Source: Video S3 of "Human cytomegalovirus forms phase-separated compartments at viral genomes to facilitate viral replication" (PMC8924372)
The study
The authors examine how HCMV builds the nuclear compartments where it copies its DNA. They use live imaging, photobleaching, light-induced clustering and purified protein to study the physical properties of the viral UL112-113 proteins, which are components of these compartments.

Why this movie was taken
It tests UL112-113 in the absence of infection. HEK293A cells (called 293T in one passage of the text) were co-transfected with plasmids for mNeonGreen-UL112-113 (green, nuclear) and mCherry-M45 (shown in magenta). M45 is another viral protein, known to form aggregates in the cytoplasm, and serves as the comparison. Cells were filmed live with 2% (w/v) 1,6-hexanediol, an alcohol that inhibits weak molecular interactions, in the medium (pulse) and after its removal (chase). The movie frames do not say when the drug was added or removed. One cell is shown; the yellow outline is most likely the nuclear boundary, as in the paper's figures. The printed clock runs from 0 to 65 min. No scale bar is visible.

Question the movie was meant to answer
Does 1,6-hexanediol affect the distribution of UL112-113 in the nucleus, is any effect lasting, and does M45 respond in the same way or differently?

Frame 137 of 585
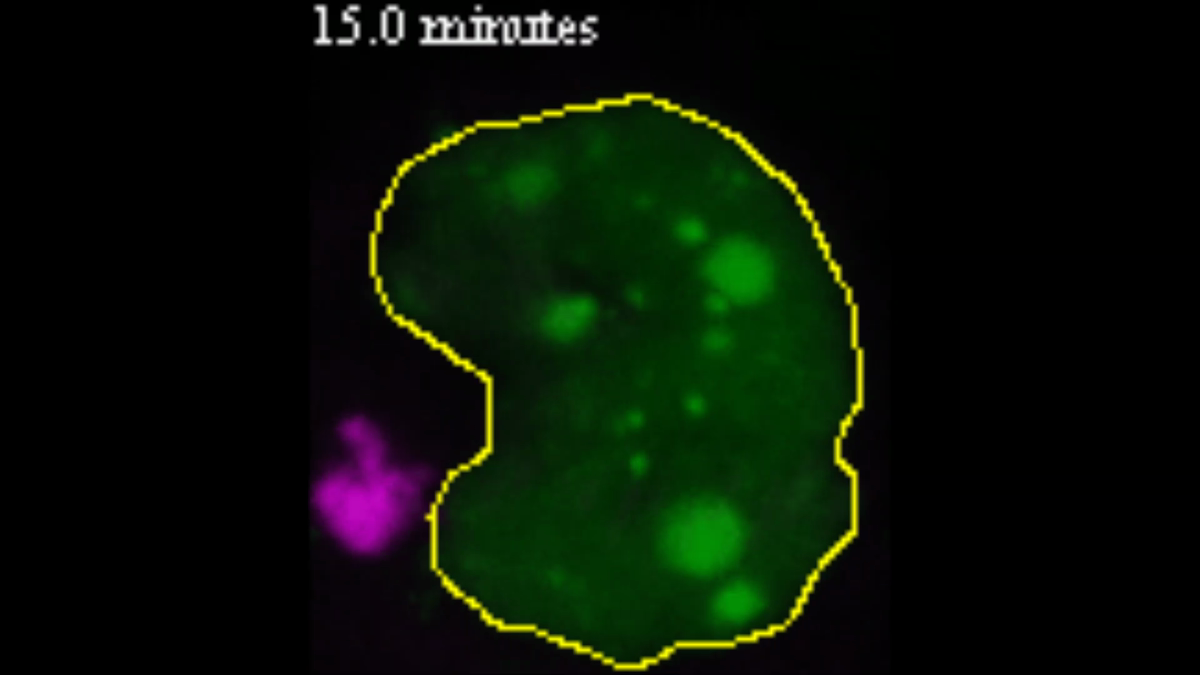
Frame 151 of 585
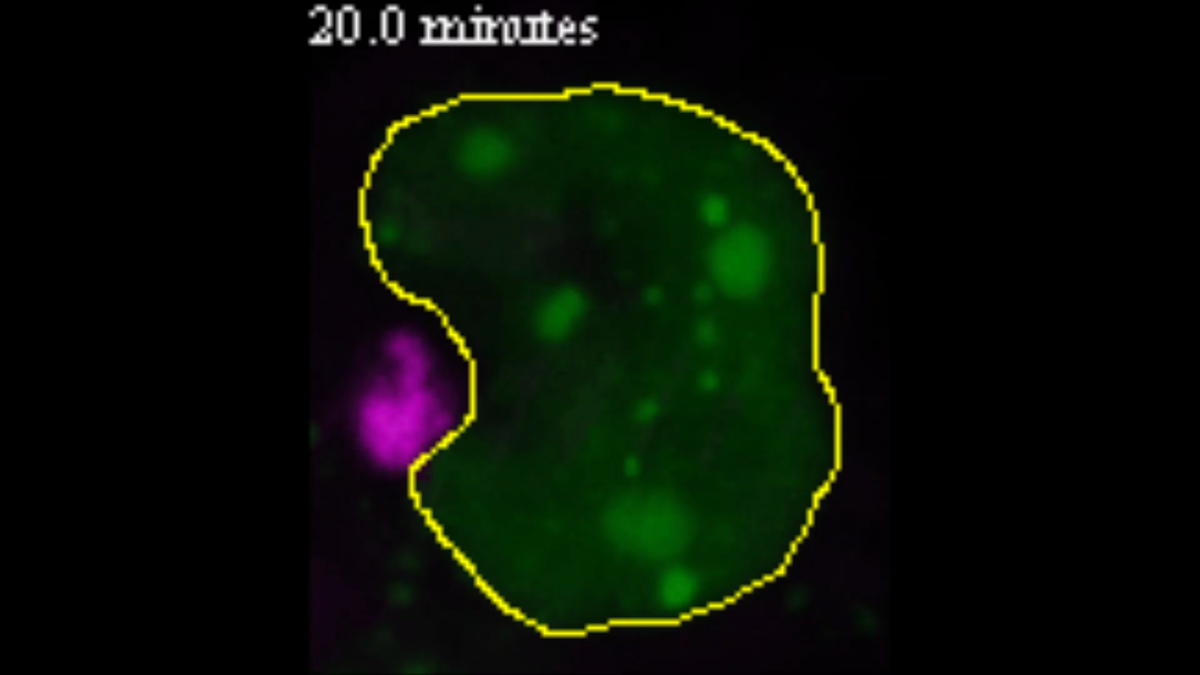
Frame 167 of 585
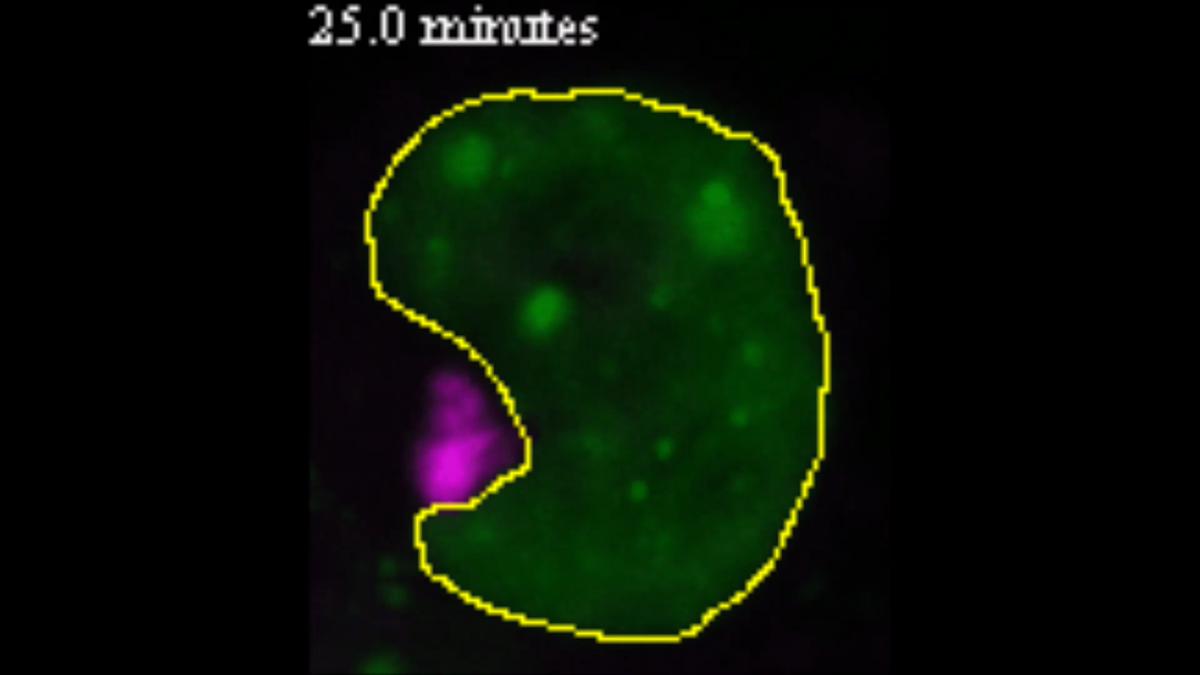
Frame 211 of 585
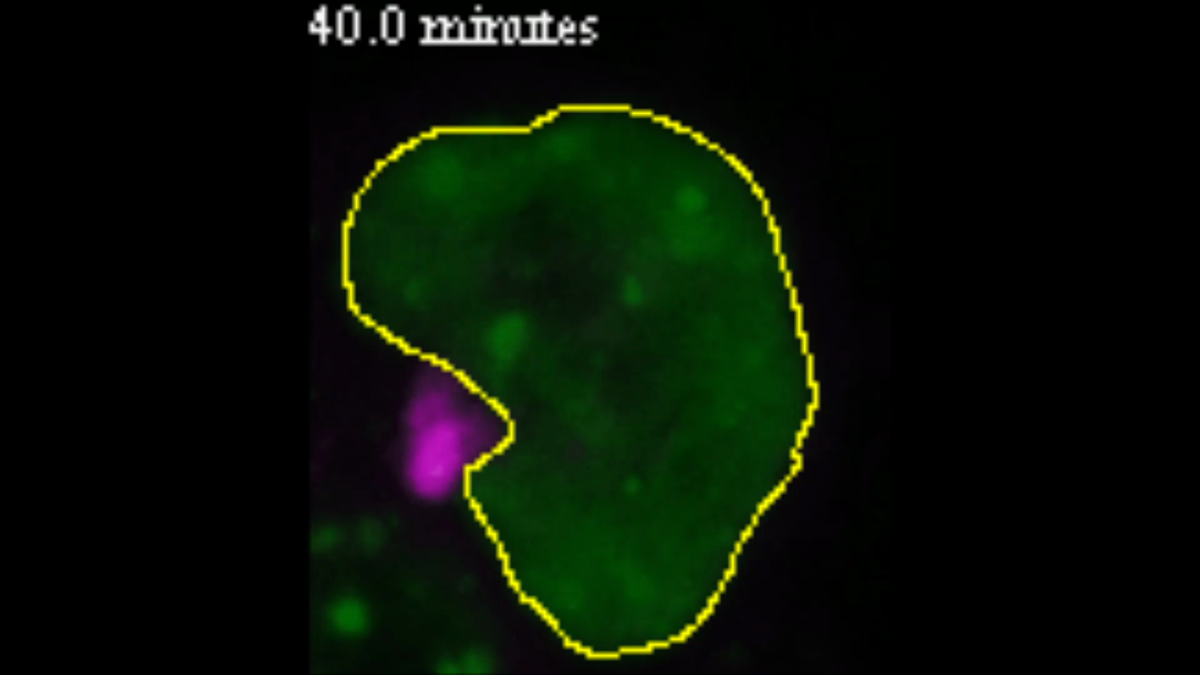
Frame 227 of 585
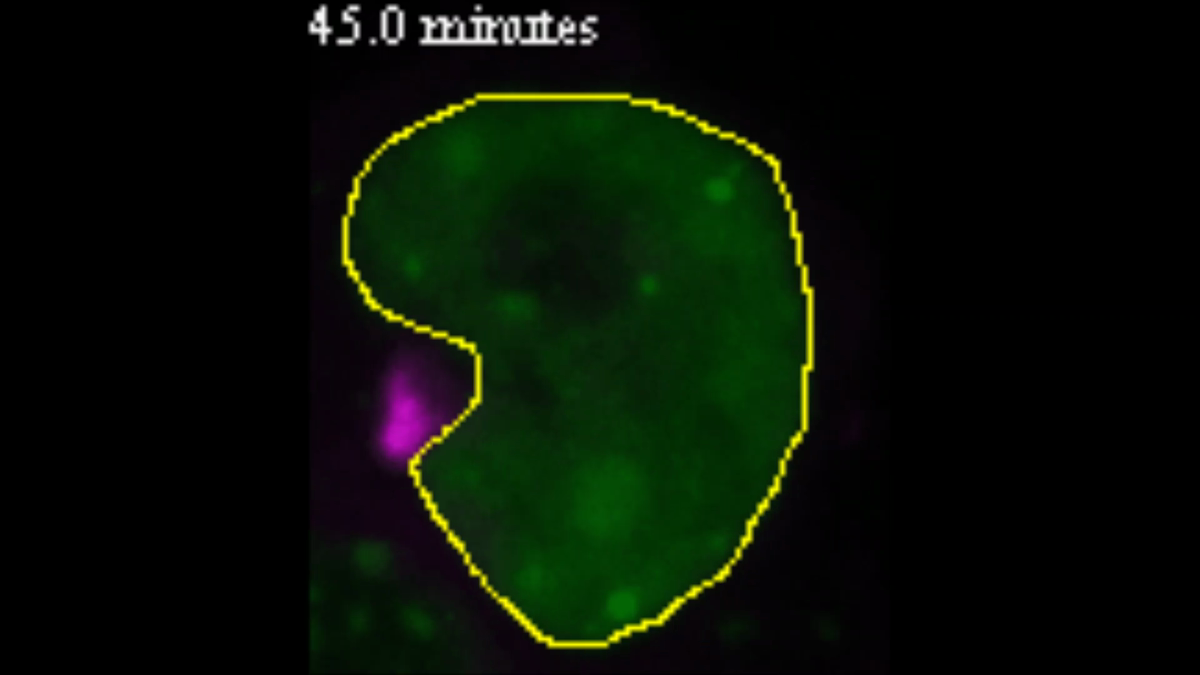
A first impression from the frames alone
One small UL112-113 focus seems to survive the whole pulse and chase without dissolving or growing. Frames: a point-like focus can be followed with small, smooth displacements from about 15 min of the pulse, past 60 min, into chase 0 min and probably to the end. It stays about the same size while large bodies dissolve and while other bodies appear and grow around it. The notes mention at single times that it stays small, but not this apparent continuity. Established knowledge: a simple condensate this small should dissolve early, and should either grow or be consumed by larger neighbours once the pool is supersaturated. Inference: it may be a different kind of assembly, such as UL112-113 bound to a fixed number of sites (plasmid DNA, a PML body or another chromatin-linked scaffold) or a hardened cluster. Its slow drift while the nuclear outline reshapes would fit anchoring. Identity across 5 min gaps rests on proximity.

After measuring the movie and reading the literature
A tiny viral protein dot dims, then recovers
In one cell, a very small dot of a viral protein is seen near the same place at 25 of 27 time points through a drug treatment and its washout, but it dims about five-fold, is missed at two time points and partly recovers, so it is not an unchanging object and may not be one object.

The first reader saw one tiny UL112-113 focus that seemed to pass through the whole hexanediol pulse and chase without dissolving or growing. The tests that would settle this, namely z-stacks, faster imaging, photobleaching and a DNA or PML label, cannot be run on this movie. What follows concerns one focus in one cell.

A small focus is detected in this region at 25 of 27 time points. From 55 min of pulse to 10 min of chase it moves with its landmarks to within about 5 display pixels, and from 25 to 65 min of chase it keeps its place beside a larger droplet in 9 of 9 images. Noise or a camera artefact is very unlikely.

Continuity is not shown. Nothing is detected at 45 and 50 min of pulse, although planted spots as bright as the focus at 60 min are recovered in 119 of 120 trials. A dimmer focus could be missed, and there is a weak excess of signal at the predicted site. A random place at 55 min has an equally strong peak within 17 to 40 pixels 15 to 46% of the time. The focus may have left the plane, dimmed, or been replaced.

Constancy fails. Background-subtracted signal falls about five-fold, with most of the fall before the gap, then partly recovers. With the focus masked out, it covaries with spots elsewhere in pulse (0.86) and chase (0.69), but not significantly after 15 min of chase (0.45). A change of focal plane could cause part of this. Constant apparent size means little near the resolution limit.

One part of the reader's claim holds. By 20 min of chase the focus has grown only 1.19-fold, against 2.24- and 3.39-fold for the two other survivors I measured. Yet it is not the only survivor: 7 foci are detected at 60 min of pulse. In one infected cell of Video S2, 2 to 5 foci remain in each of 10 late pulse images; the paper describes such compartments as dissolving completely within minutes to 2 h.

The simplest reading is a droplet at a favoured site that dissolves incompletely, or re-forms, at a low dose. Plasmid DNA nucleates these droplets according to the paper; that DNA holds this focus is inference. Incomplete dissolution at low dose is known for other nuclear bodies, and a review suggests DNA binding for partly resistant ICP4 condensates. A small resistant core is not excluded. What remains is a modest caution: Figure 2F and Video S3 show a few faint residual foci that the paper neither marks nor counts.

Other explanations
1. Different foci linked across the 45-50 min gap (about 25%). FOR: two missed images, 15-46% chance of an equal peak within 17-40 px, narrower focus after the gap. AGAINST: good tracking on each side; weak excess signal at the predicted site. Cannot be decided at 5 min in one plane.
2. One focus leaving and re-entering the plane (not exclusive; would rescue continuity). FOR: a large faint body and a lower-edge spot appear at pulse 45. AGAINST: no direct test; would also weaken my dimming argument, though the drop was already about 4-fold by pulse 40, before the gap.
3. Hardened or fixed-stoichiometry assembly, as the reader proposed (about 12%). FOR: poor regrowth, outlasts one sibling. AGAINST: five-fold loss and partial recovery, the outcome the reader named as refuting. A fixed core under an exchanging shell is not excluded.
4. Hot pixel or compression artefact (under 3%). AGAINST: moves with landmarks, wider than one pixel, changes brightness.
5. Anchoring inferred from slow drift: not diagnostic. Other foci move with it, and 2.5% hexanediol itself reversibly slows chromatin (PMC7898662).

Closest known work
Nearest: PMC8924372 (opened; source): same protein, drug and cell; dissolution, re-formation and DNA nucleation reported, residual single foci not. PMC9147375 (opened; review by the same group): mature HCMV compartments resist hexanediol, and HSV-1 ICP4 condensates in transfected cells are only partially dissolved, perhaps through cellular DNA binding; same idea, different protein. PMC8123221 (opened; the ICP4 study): 'almost completely disappeared after 10 min' in 3.5% hexanediol; no single-focus tracking in the passages read. PMC7898662 (opened): 1.64 of 2.98 Cajal-body foci per cell remain in 2.5% hexanediol; chromatin motion reversibly reduced. PMC8369800 (opened): prolonged 1.5% hexanediol causes aberrant aggregation. Left as new: only the count and tracking of residual UL112-113 foci in one published cell.

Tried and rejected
Rejected: hot pixel; constant intensity; sole survivor. Corrected from my first draft: noise range (now 5.5-14.5), 'steps mostly small' (they are 1-25 px), the 12 px chance figure (too narrow; now 17-40 px), and the within-phase correlations, which had included the focus itself (now masked). First spot count in Video S2 was contaminated by the outline; redone with an interior mask, with 1 of 26 images failing. Tracking in Video S2 was not attempted because the nucleus deforms strongly. The landmark fit across the gap is too loose to decide identity.

